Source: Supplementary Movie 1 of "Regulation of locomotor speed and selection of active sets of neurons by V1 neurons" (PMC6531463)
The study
The authors selectively kill spinal V1 neurons (ipsilaterally projecting inhibitory interneurons defined by En1 expression) in larval zebrafish, using diphtheria toxin A, and test what these neurons do in swimming. Most of the work is electrical recording from immobilised larvae (fictive swimming).

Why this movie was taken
To look at actual movement in freely moving larvae, alongside the recordings from immobilised ones. Two 3-day-old larvae are shown, each given a sudden touch. Top panel, labelled Control: control larva. Bottom panel, labelled En1-DTA: larva carrying en1b:loxP-RFP-loxP-DTA and hoxa4a/9a:Cre, so that the toxin is made in en1b-positive neurons of the spinal cord (Cre also covers part of the caudal hindbrain). Greyscale images with no fluorescent marker. The panels differ in width, and the larvae start at different positions and orientations. A printed clock runs from -20 to 548 ms; the paper does not say what defines time zero (presumably the touch or response onset). No scale bar is visible in the supplied frames.

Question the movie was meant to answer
How do control and En1-DTA larvae move after a sudden touch, and does their movement differ?

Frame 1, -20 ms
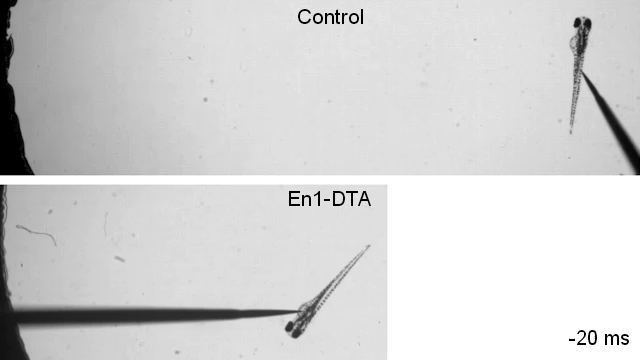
Both larvae appear to be at rest, their trunks nearly straight with no bend that would indicate one-sided muscle contraction, although a single frame cannot prove stillness. From other work, touch on the trunk skin excites Rohon-Beard sensory neurons, and touch on the head excites trigeminal neurons. These recruit spinal circuits and hindbrain reticulospinal cells such as the Mauthner neuron, which typically drive a fast body bend followed by swimming. In the spinal cord, excitatory interneurons including V2a cells drive motor neurons, commissural inhibition keeps left and right alternating, and a head-to-tail delay turns the bends into a travelling wave.

V1 neurons inhibit targets on their own side, so they could help end each motor burst and set how quickly the next cycle begins, or shape which motor circuits are active. The toxin blocks protein synthesis and kills them, so the test is whether bending, rhythm or speed changes without them. The En1-DTA larva has no obvious gross body defect here, but the frame cannot show the neuron loss itself.

The probe lies against the mid-trunk of the control but near the yolk, close behind the head, in the En1-DTA larva. Different sensory input could therefore affect the first turn independently of genotype.

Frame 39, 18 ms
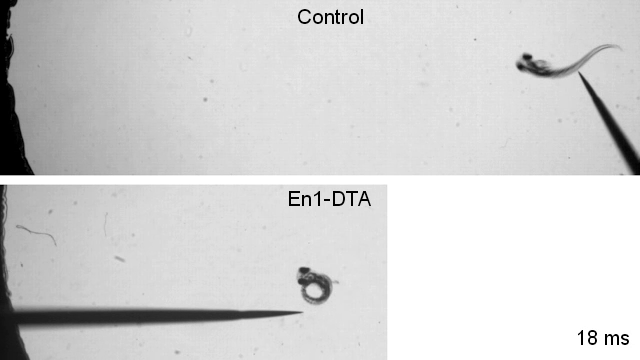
Both larvae launch a fast escape bend, starting between -1 and 5 ms after holding still until then, so clock zero lies close to response onset. Each head swings away from the probe, and by 12 ms both bodies are deeply curled. The similar onset suggests that the sensory-to-motor pathway, probably including Mauthner-type reticulospinal cells, still works in the En1-DTA larva.

They differ in ending the bend. By 18 ms the control's anterior trunk already curves the opposite way while its tail keeps the first curvature, as expected if contralateral motor neurons take over from head to tail. The En1-DTA larva stays coiled, its tail overlapping its body, and its head keeps rotating in the original direction.

Losing V1 inhibition could prolong or strengthen the motor burst on the bending side, delaying the switch. However, its touch nearer the head could also evoke a larger turn, and this is one larva per group.

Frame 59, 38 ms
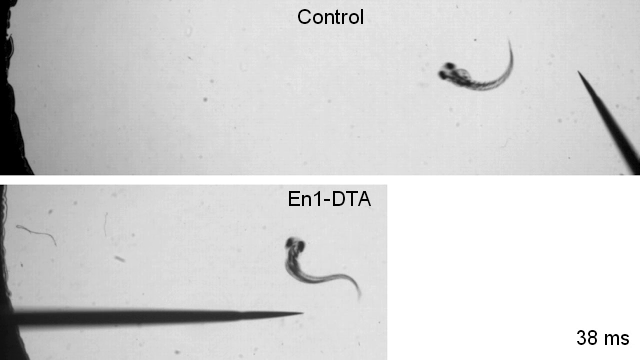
The control is now swimming fast while the En1-DTA larva is only completing its first change of side. The control's trunk bends one way at 21 ms, the other way around 28 ms, and back by 38 ms. That is one cycle in about 17 ms, or roughly 60 Hz. Each bend travels tailward, carrying the larva about two-thirds of a body length.

The En1-DTA larva turns its head the original way only until about 22 ms but stays coiled through 28 ms, then uncoils from the front. By 35 ms its anterior trunk curves to the opposite side while the tail keeps the old bend, a posture the control reached by 18 ms. Side switching and head-to-tail propagation therefore survive, but come late, and it advances little.

This fits a first motor burst prolonged without V1 inhibition, probably delaying the next half-cycle. A tighter coil, perhaps from the more anterior touch, would also take longer to unwind, so later swim cycles are the better test.

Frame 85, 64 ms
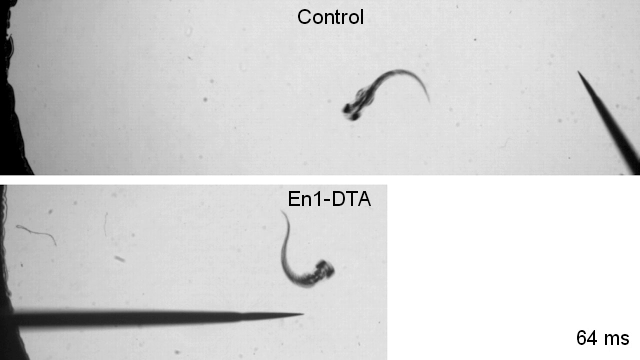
The control holds a steady fast rhythm, while the En1-DTA larva makes another prolonged, deep bend where the control fits in about three. The control repeats its 38 ms bend at 55 ms and its opposite bend at 47 and 64 ms, again about 17 ms per cycle, and moves forward roughly a body length.

The En1-DTA larva carries its new bend tailward and closes into a near-complete coil by 47-51 ms, its head swinging about half a turn. It then uncoils, and by 64 ms its anterior trunk curves back while the tail lags, roughly mirroring its 38 ms posture. That is about 26 ms per half-cycle, near 20 Hz, and it mostly turns in place.

A slow, deep bend on both sides makes touch position a weaker explanation. It fits motor bursts that end late without V1 inhibition, and in mice V1 loss also slows locomotor rhythm. This bend could still be an escape counter-turn rather than swimming.

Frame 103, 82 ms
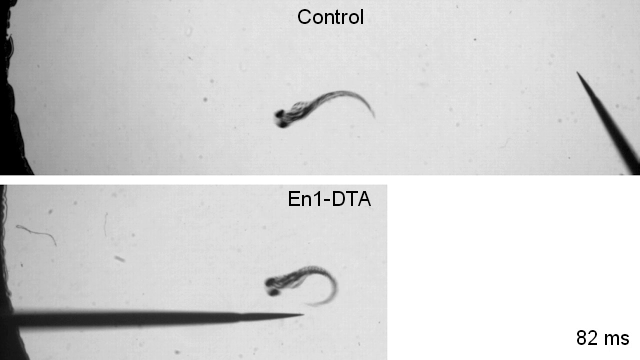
The control completes another full swim cycle, while the En1-DTA larva makes one more slow, deep bend, now on the side of its first coil. The control's trunk passes through the opposite bend at about 70-73 ms and is back near its starting phase by 82 ms, still close to 17 ms per cycle, and it advances a little over half a body length.

The En1-DTA larva closes its coil by 70 ms, holds it until about 76 ms, then unwinds from the front. At 82 ms its anterior trunk has straightened while its tail remains curled. Its head has swung nearly half a turn, with little net travel.

This third alternating coil weakens the idea of a single escape counter-turn and suggests a repeating rhythm near 20 Hz. Struggling is also slow and deep, but typically travels tail to head; here the bends still start anteriorly. Late burst termination remains the likely cause, although tight coils themselves may add unwinding time.

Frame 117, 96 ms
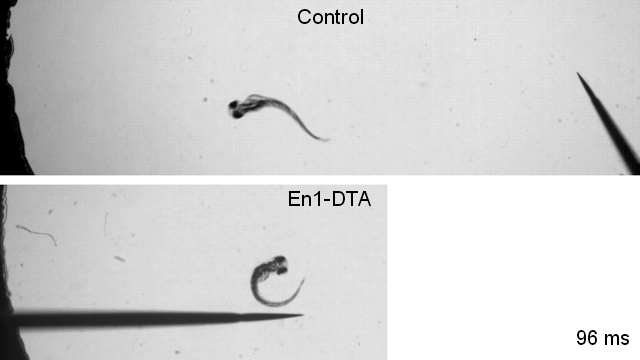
The En1-DTA larva starts a fourth deep bend, back on the side of its second, so its slow alternating rhythm now repeats on the same side. By 87 ms its anterior trunk curves to this side while the tail keeps the old bend, the posture it held at 35-38 ms. That makes a full cycle about 50 ms, supporting the 20 Hz estimate. The bend moves tailward as the head swings about half a turn, and by 96 ms the body is a tight C, with little net travel. Such large, rapid swings argue against weak muscle or weak motor drive. Crossed inhibition probably still alternates the sides; what seems missing is same-side inhibition ending each burst early, although V1 loss could also alter which motor circuits are recruited.

The control bends the other way at 89-91 ms, then re-forms its next bend from the front by 94-96 ms, consistent with its 17 ms cycle. Its shallower travelling waves carry it nearly half a body length.

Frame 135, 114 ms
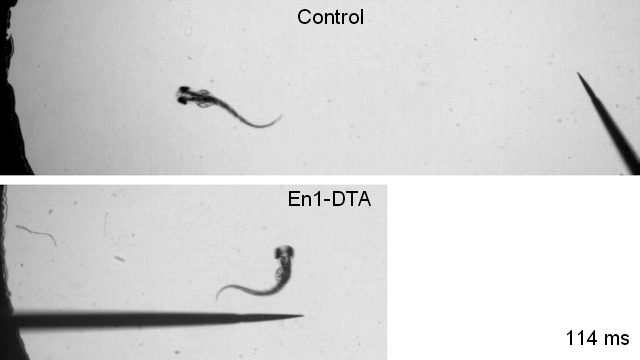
The En1-DTA larva finishes its fourth deep bend and switches sides again on the same slow schedule, so its spinal rhythm generator is still cycling, not locked on one side. It closes the coil by about 99-102 ms, then unwinds from the front. By 111-114 ms its anterior trunk has curved the other way while the tail keeps the old bend, the posture it held at 64 ms. That again makes about 50 ms per cycle, with little net travel.

The head barely turns while the coil is held, then swings back about a quarter turn within roughly 6 ms. A quick reversal after a long hold fits late burst termination better than weak contraction, although muscle activity is not measured here. The tail reaches the probe around 105-108 ms, so renewed touch could contribute.

The control completes nearly one cycle and advances about half a body length. It is slightly short of its 96 ms phase at 114 ms, hinting at a cycle nearer 20 ms, perhaps as escape drive begins to fade.

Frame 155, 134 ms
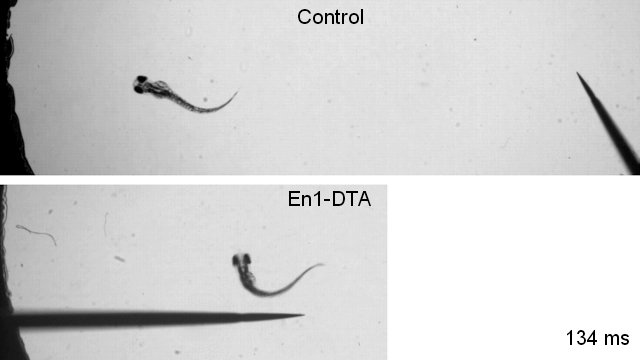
The En1-DTA larva completes a fifth deep bend and switches sides again, but this half-cycle is shorter. Its coil closes at about 121-124 ms, then opens from the front. At 134 ms its anterior trunk curves the other way while the tail tip lags, roughly mirroring its 114 ms posture. That is about 20 ms, against 24-27 ms before, with the head swinging about a third of a turn each way and little net travel. Without V1 inhibition, other mechanisms, such as crossed inhibition or the motor burst adapting, must still end each burst. Fading excitation might now let them act sooner, though one half-cycle is weak evidence.

The control slows while keeping shallow, tailward-travelling bends. At 134 ms it has not quite regained its 114 ms phase, so its cycle now exceeds 20 ms (roughly 45 Hz), and it advances about 0.4 body lengths. This supports fading escape drive, probably with slower V2a and motor neuron groups taking over. The rhythm gap narrows, but the control still swims faster and travels farther.

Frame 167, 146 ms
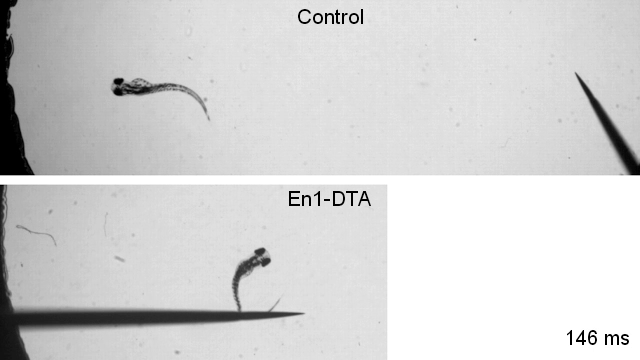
The En1-DTA larva deepens its sixth bend without switching sides, while the control finishes a half-cycle. In the En1-DTA larva, the bend begun anteriorly at 134 ms reaches the tail by about 138 ms, closing the trunk into an open C. The head swings about a sixth of a turn, mostly before 142 ms, then barely moves as the C is held. The posture again suggests same-side muscle activity outlasting the turn, with no visible unwinding yet, so the shorter previous half-cycle is not yet confirmed as a trend. The C looks looser than the early coils, perhaps because excitation is fading. Its mid-trunk and tail cross the probe by 144-146 ms; if they touch it, sensory drive could be renewed.

The control carries its bend tailward and roughly mirrors its 134 ms posture within 12 ms, near 40 Hz. It advances about 0.2 body lengths, in line with gradually slowing but still propulsive swimming.

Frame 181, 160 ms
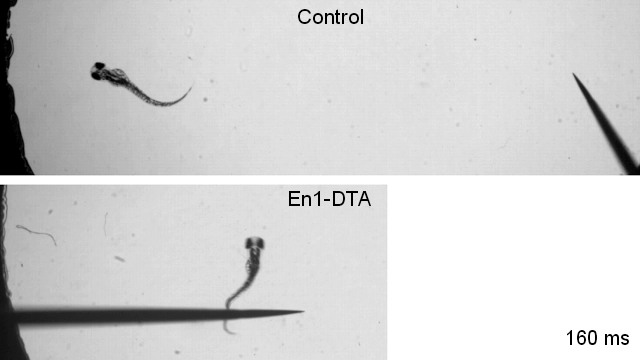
The En1-DTA larva ends its sixth bend and starts switching sides again after about 26 ms. Its head stays nearly still while the C is held through 155 ms, although the tail is already opening, then swings about a sixth of a turn by 160 ms. The anterior trunk now curves the other way while the tail keeps the old bend, the same stage it reached at 114 ms. That makes about 46 ms per cycle, or 22 Hz, so the shorter half-cycle ending at 134 ms was not the start of a speeding trend. Tail overlap with the probe brings no obvious new burst.

The control carries its next bend to the tail and roughly mirrors its 146 ms posture, a half-cycle of about 13 ms (near 38 Hz), advancing about 0.2 body lengths. The control has thus slowed from 60 Hz while the En1-DTA larva has stayed near 20 Hz. Without V1 inhibition, probably the fast end of the speed range is lost, while the slow rhythm persists.

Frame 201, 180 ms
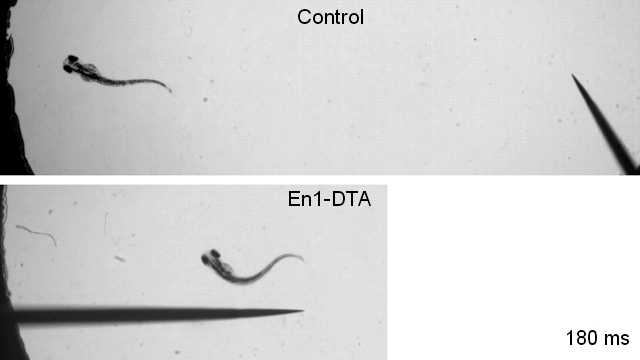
The En1-DTA larva still cycles more slowly than the control, but the gap has narrowed. The control's opposite tail bends now come about 15 ms apart (a cycle of about 30 ms, 33 Hz), advancing it about a quarter body length as escape drive probably fades further.

The En1-DTA larva makes its seventh bend. Its head swings about a third of a turn by 170 ms, the coil holds through 173 ms, and by 180 ms the anterior trunk curves the other way while the tail lags. That half-cycle is about 20 ms, and the full cycle since 134 ms is about 46 ms (22 Hz). Both recent short half-cycles fall on the same side, so the one ending at 134 ms may reflect left-right asymmetry, perhaps uneven cell loss or uneven drive.

The control has nearly halved its own rate without deepening its bends, so slower cycling need not by itself produce coils. Without V1 inhibition, bursts may also be stronger or recruit more motor neurons, although the two larvae may differ in remaining drive.

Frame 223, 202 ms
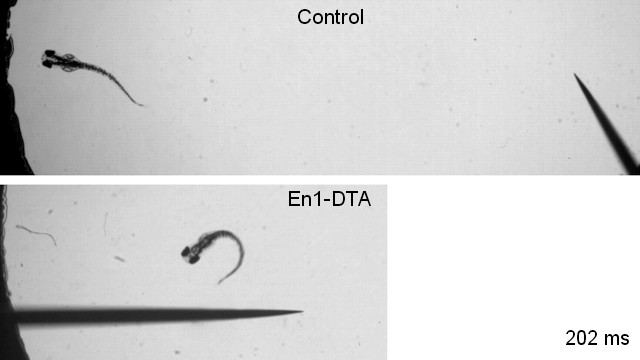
The En1-DTA larva now switches sides sooner than the control. Its eighth bend stays an open U through 184-187 ms, without the long-held coil. The anterior trunk straightens by 191 ms and curves the other way by 195 ms, roughly mirroring its 180 ms posture. That half-cycle is about 15 ms, its shortest so far, and the full cycle since 160 ms is about 35 ms (near 29 Hz). Because this short burst falls on the side that had been slow, the left-right asymmetry I suggested looks less likely, and the rhythm is not fixed near 20 Hz. Fading excitation may let bursts end sooner without V1 inhibition, though the tail meets the probe around 191 ms and contact could have contributed. The ninth bend still closes into a deep C by 202 ms, the head swinging about a third of a turn, so strong bending persists.

The control's half-cycle is now about 18 ms (near 27 Hz), its shallow bend still travelling tailward and moving it roughly 0.2 body lengths.

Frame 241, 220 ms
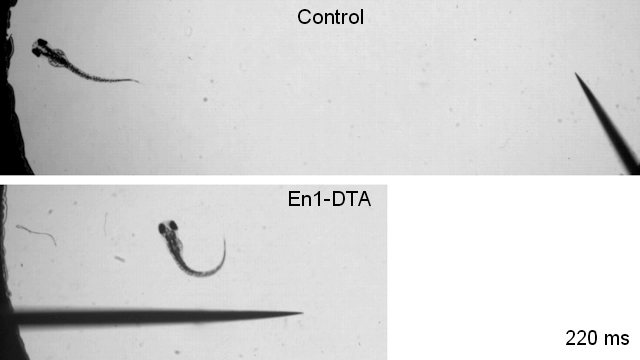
The En1-DTA larva ends its ninth bend quickly, so the shortened rhythm now holds for two successive half-cycles, one on each side. The C opens from the front by 205 ms, and by 208-211 ms the anterior trunk curves the other way while the tail keeps the old bend. That is 13-16 ms after the previous switch and about 30 ms per cycle (near 33 Hz). The body stays clear of the probe, so new contact is not needed to explain it. The tenth bend swings the head nearly a third of a turn and reaches the tail by 217-220 ms, forming an open U, with about a quarter body length of travel.

The control takes about 18 ms to mirror its 202 ms posture (near 28 Hz), turning slightly and advancing only about 0.1 body lengths.

So the En1-DTA larva speeds up as the control slows, though it is still well below the control's initial 60 Hz. Perhaps V1 inhibition matters most for ending bursts when escape excitation is strong; shallower bends also unwind sooner.

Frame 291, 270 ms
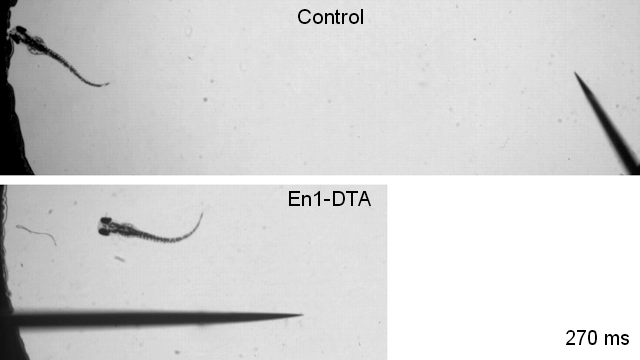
The En1-DTA larva shifts from turning in place to forward swimming as its deep coiling fades. It switches sides by 228 ms, the head swinging about a third of a turn into a deep C by 237 ms. The C holds through 245 ms, then opens from the front, and by 262 ms the anterior trunk curves the other way. The next bend reaches the tail by 270 ms as a shallow J, with little head swing, and the larva advances about half a body length. The spinal circuit can therefore still make propulsive waves, probably once weaker drive recruits fewer motor neurons.

The latest completed half-cycle takes about 30 ms, returning the cycle to 45-50 ms (near 20 Hz), so the speeding up I noted at 220 ms was transient.

The control cycles in about 38 ms (26 Hz) and advances 0.2 body lengths, but its head reaches the dish edge, which may limit travel. The larvae now look much more alike, suggesting that V1 loss matters less during slow swimming.

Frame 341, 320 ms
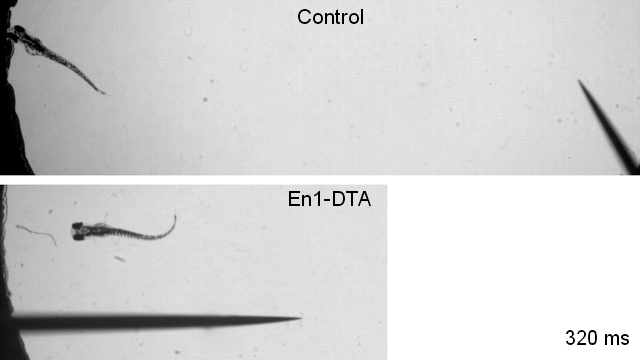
The En1-DTA larva now swims forward on a steady slow rhythm, so its spinal circuit can end bursts, alternate sides and send a head-to-tail wave when drive is probably low. By 278 ms its anterior trunk has changed sides while the tail tip keeps the old bend. The new bend hooks the tail at 295 ms, and by 303 ms the body roughly mirrors its 278 ms posture. It is back near its 270 ms phase by 320 ms, a cycle of about 45 ms (22 Hz). No coil forms, the head swings only slightly, and the larva advances about a quarter body length on a nearly constant heading.

The control's tail completes a cycle in about 42 ms (24 Hz), but its head stays against the dish edge, so distance can no longer be compared. The near-matching rhythms strengthen the idea that V1 neurons matter most for fast, strongly driven swimming. The En1-DTA larva's tail still sweeps wider, though the edge may restrain the control.

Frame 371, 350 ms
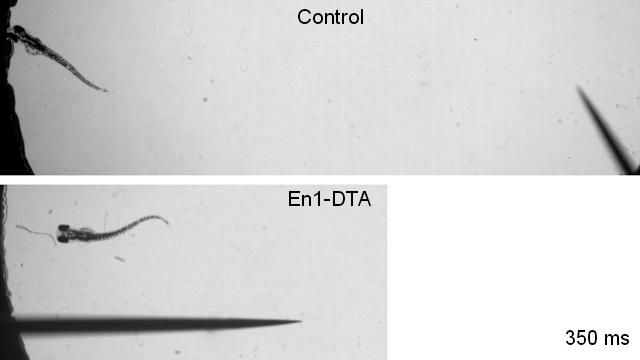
The En1-DTA larva keeps swimming forward with a clear head-to-tail wave, so without V1 neurons its remaining circuit still sets the delay along the trunk during slow swimming. The bend crest moves from the anterior trunk at 325 ms to near the tail at 350 ms, while the opposite curve begins anteriorly by about 345 ms. The body then roughly mirrors its 325 ms posture, a half-cycle of about 25 ms (near 20 Hz). The head yaws only slightly and returns to its heading, and the larva advances about 0.13 body lengths.

This is similar to the half-cycles during the early coils, yet the trunk now forms a shallow S. Coil depth has therefore changed more than rhythm, probably because weaker excitation recruits fewer motor neurons.

The control, still against the dish edge, makes smaller bends without losing its rhythm. Its tail bends to one side by about 328 ms and only slightly past straight to the other by 347 ms, about 42 ms after its last bend to that side (24 Hz). Weaker drive or restraint at the edge could explain the small bend, while the timing of side switching holds.

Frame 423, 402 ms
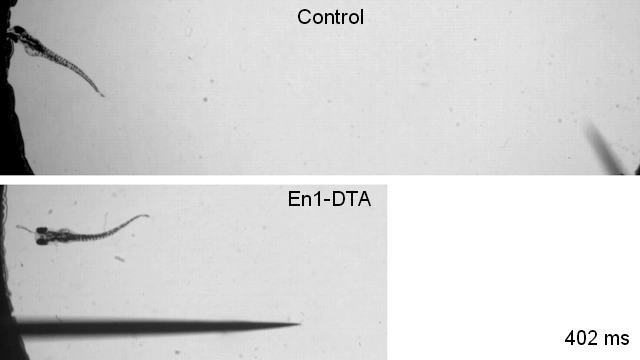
The two spinal rhythms remain close: a full cycle takes about 47 ms (21 Hz) in the En1-DTA larva and 42 ms (24 Hz) in the control. In the En1-DTA larva, one bend hooks the tail by 367 ms, the anterior trunk has curved the other way by 376 ms, and that bend reaches the tail by 385-393 ms. By 402 ms the body is back near its 355 ms phase. The head yaws slightly each way but keeps its overall heading, and the larva advances about 0.2 body lengths.

The control, with its head still at the dish edge, bends its tail to one side by 367 ms, to the other by about 390 ms, and is near its 360 ms phase at 402 ms. These bends are larger than its weak one near 347 ms, so that dip was not the start of its bout ending.

Without V1 neurons, other mechanisms, probably including crossed inhibition, can therefore end bursts on time at low drive. The En1-DTA tail still sweeps wider, but the control's contact with the edge prevents a fair comparison of amplitude or thrust.

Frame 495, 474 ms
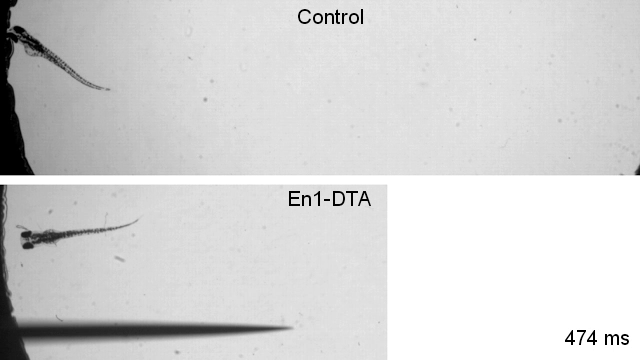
The En1-DTA larva's swimming appears to be dying out, with each bend weaker than the last. It first completes another slow cycle: one bend hooks the tail by 414 ms, the opposite bend reaches the tail by 438 ms, and by 450 ms the body is back near its 402 ms phase, about 48 ms (21 Hz). The next bend reaches the tail only as a gentle curve at 462 ms, and by 474 ms the trunk is nearly straight, with slight bending left at the tail. The larva advances only about 0.13 body lengths.

Rhythm thus holds while bending fades, probably because falling excitation recruits fewer motor neurons. If the bout is ending, the circuit can wind down without V1 neurons, although a pause between bends remains possible.

The control, still at the dish edge, keeps making small alternating tail bends, about 44 ms per cycle (23 Hz), so the two rhythms stay close. Its longer bout need not reflect genotype, since bout length varies.

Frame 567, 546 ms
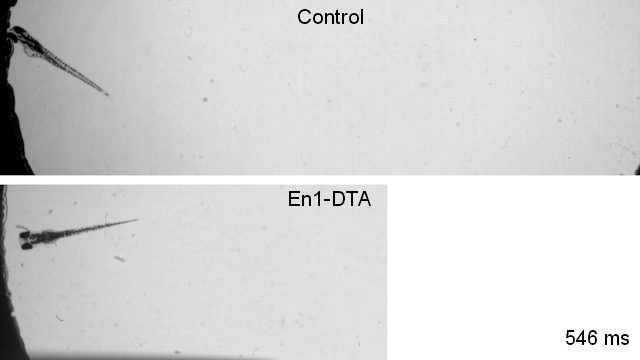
The En1-DTA larva's bout has probably ended, and the control's rhythm fades soon after. By 486 ms the En1-DTA larva has lost its last tail hook, leaving only a gentle curve. From about 510 ms it lies straight and still, well past the next expected half-cycle, so a pause between bends is now less likely. Its motor circuit can therefore wind down without V1 neurons, presumably as excitation falls below what sustains the rhythm. Its snout stops about a tenth of a body length from the dish edge with a loose fibre against the head, so contact might also have helped end the bout.

The control, still at the dish edge, bends its tail the other way by 496 ms and back by 520 ms, about 45 ms per cycle (22 Hz). The opposite bend due near 540 ms does not form, and its trunk is nearly straight at 534-546 ms, so it is probably also stopping and the two bouts differ little in length.

Overall, the clearest contrast came early: fast, shallow, propulsive waves in the control against slow, deep coils without V1 neurons, converging as drive presumably fell. This supports a V1 role in ending bursts on time during fast swimming, but rests on one larva each and no recording of muscle or neuron activity.

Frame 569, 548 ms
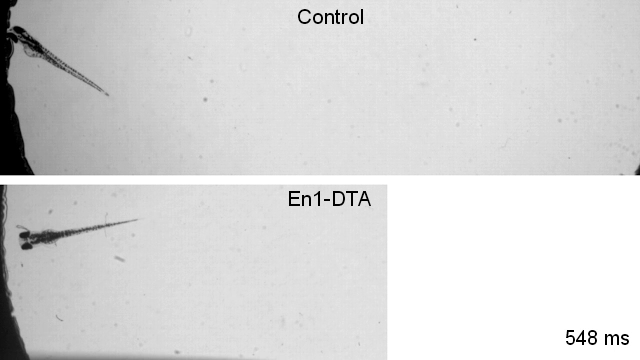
Neither larva visibly changes over these last 2 ms: both trunks stay nearly straight, with no new bend to indicate one-sided muscle contraction. The interval is only about a twentieth of a slow swim cycle, so on its own it cannot show that either motor circuit has stopped.

For the En1-DTA larva, it extends a stillness that has lasted since about 510 ms, nearly a full slow cycle, which supports a bout that has ended rather than paused. The control has been nearly straight only since about 534 ms, less than one half-cycle at its last rhythm, so its stop remains probable, and my remark that the two bouts differ little in length is provisional because the movie ends here.

The stillness adds nothing about how V1 neurons act; that inference still rests on the early contrast between fast travelling waves and slow coils.

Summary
A touch excites sensory neurons, which recruit hindbrain and spinal circuits. Excitatory interneurons then drive motor neurons, crossed inhibition alternates the sides, and a head-to-tail delay makes a travelling wave. V1 neurons add same-side inhibition that could end each burst.

Both larvae began a fast bend between -1 and 5 ms. By 18 ms the control was already switching sides. It swam at about 60 Hz with propulsive waves, slowing to about 38 Hz by 160 ms, about 27 Hz near 200 ms and 22-24 Hz from about 300 ms, and reached the dish edge by about 270 ms. The En1-DTA larva switched only around 35 ms, then made alternating deep coils, mostly turning in place at 19-22 Hz until 160 ms. From 20 to 160 ms it moved about half a body length, the control about 3.6. It briefly reached about 33 Hz near 211 ms. From about 262 ms it swam forward with shallower bends, at 19-22 Hz, and lay still from about 510 ms. The control was nearly straight from about 534 ms.

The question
Yes, the movement differs, and the movie shows this clearly for these two larvae. The contrast is plainest from 18 to 160 ms: fast, shallow, forward-driving waves in the control against slow, deep coils in the En1-DTA larva (96 ms shows both). Response onset, side alternation and head-to-tail waves survive. By 320 ms the rhythms nearly match, although wall contact limits comparison of the control's distance and amplitude.

As a test of V1 function, the answer is partial. Late burst ending fits, and in isolated mouse cord silencing V1 neurons slows the rhythm while raising motor neuron spiking in each cycle (PMC6759197). But there is one larva each, no neural or muscle activity is recorded, and the Cre also covers caudal hindbrain. The touch sites also differ, and stimulating more anterior trunk touch neurons is known to give larger bends (PMC4904276), which could deepen the first coil.

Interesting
1. Apart from one brief speed-up, the En1-DTA larva kept a cycle near 45-52 ms while deep coils gave way to shallow waves. Rhythm and bend strength may be set separately, with falling drive recruiting fewer motor neurons. Moderately sure of the pattern, less of the cause. Test: paired motor neuron recordings or calcium imaging across a bout.

2. Its cycle shortened to about 30 ms between about 180 and 228 ms, then lengthened again, while the control slowed steadily. Fast circuitry may remain usable within a window of drive, or shallower coils may simply unwind sooner. Low confidence: few cycles. Test: graded stimulation of many larvae, with fictive recordings to exclude body mechanics.

3. Its deep coils still started at the head and moved tailward, unlike typical struggling. Forward-swimming circuitry may be running with prolonged or excessive bursts, perhaps including slow-type neurons normally silenced at high speed. The direction is fairly certain, the recruitment a guess. Test: multi-segment recordings, slow- and fast-type neuron recordings, and acute V1 silencing.

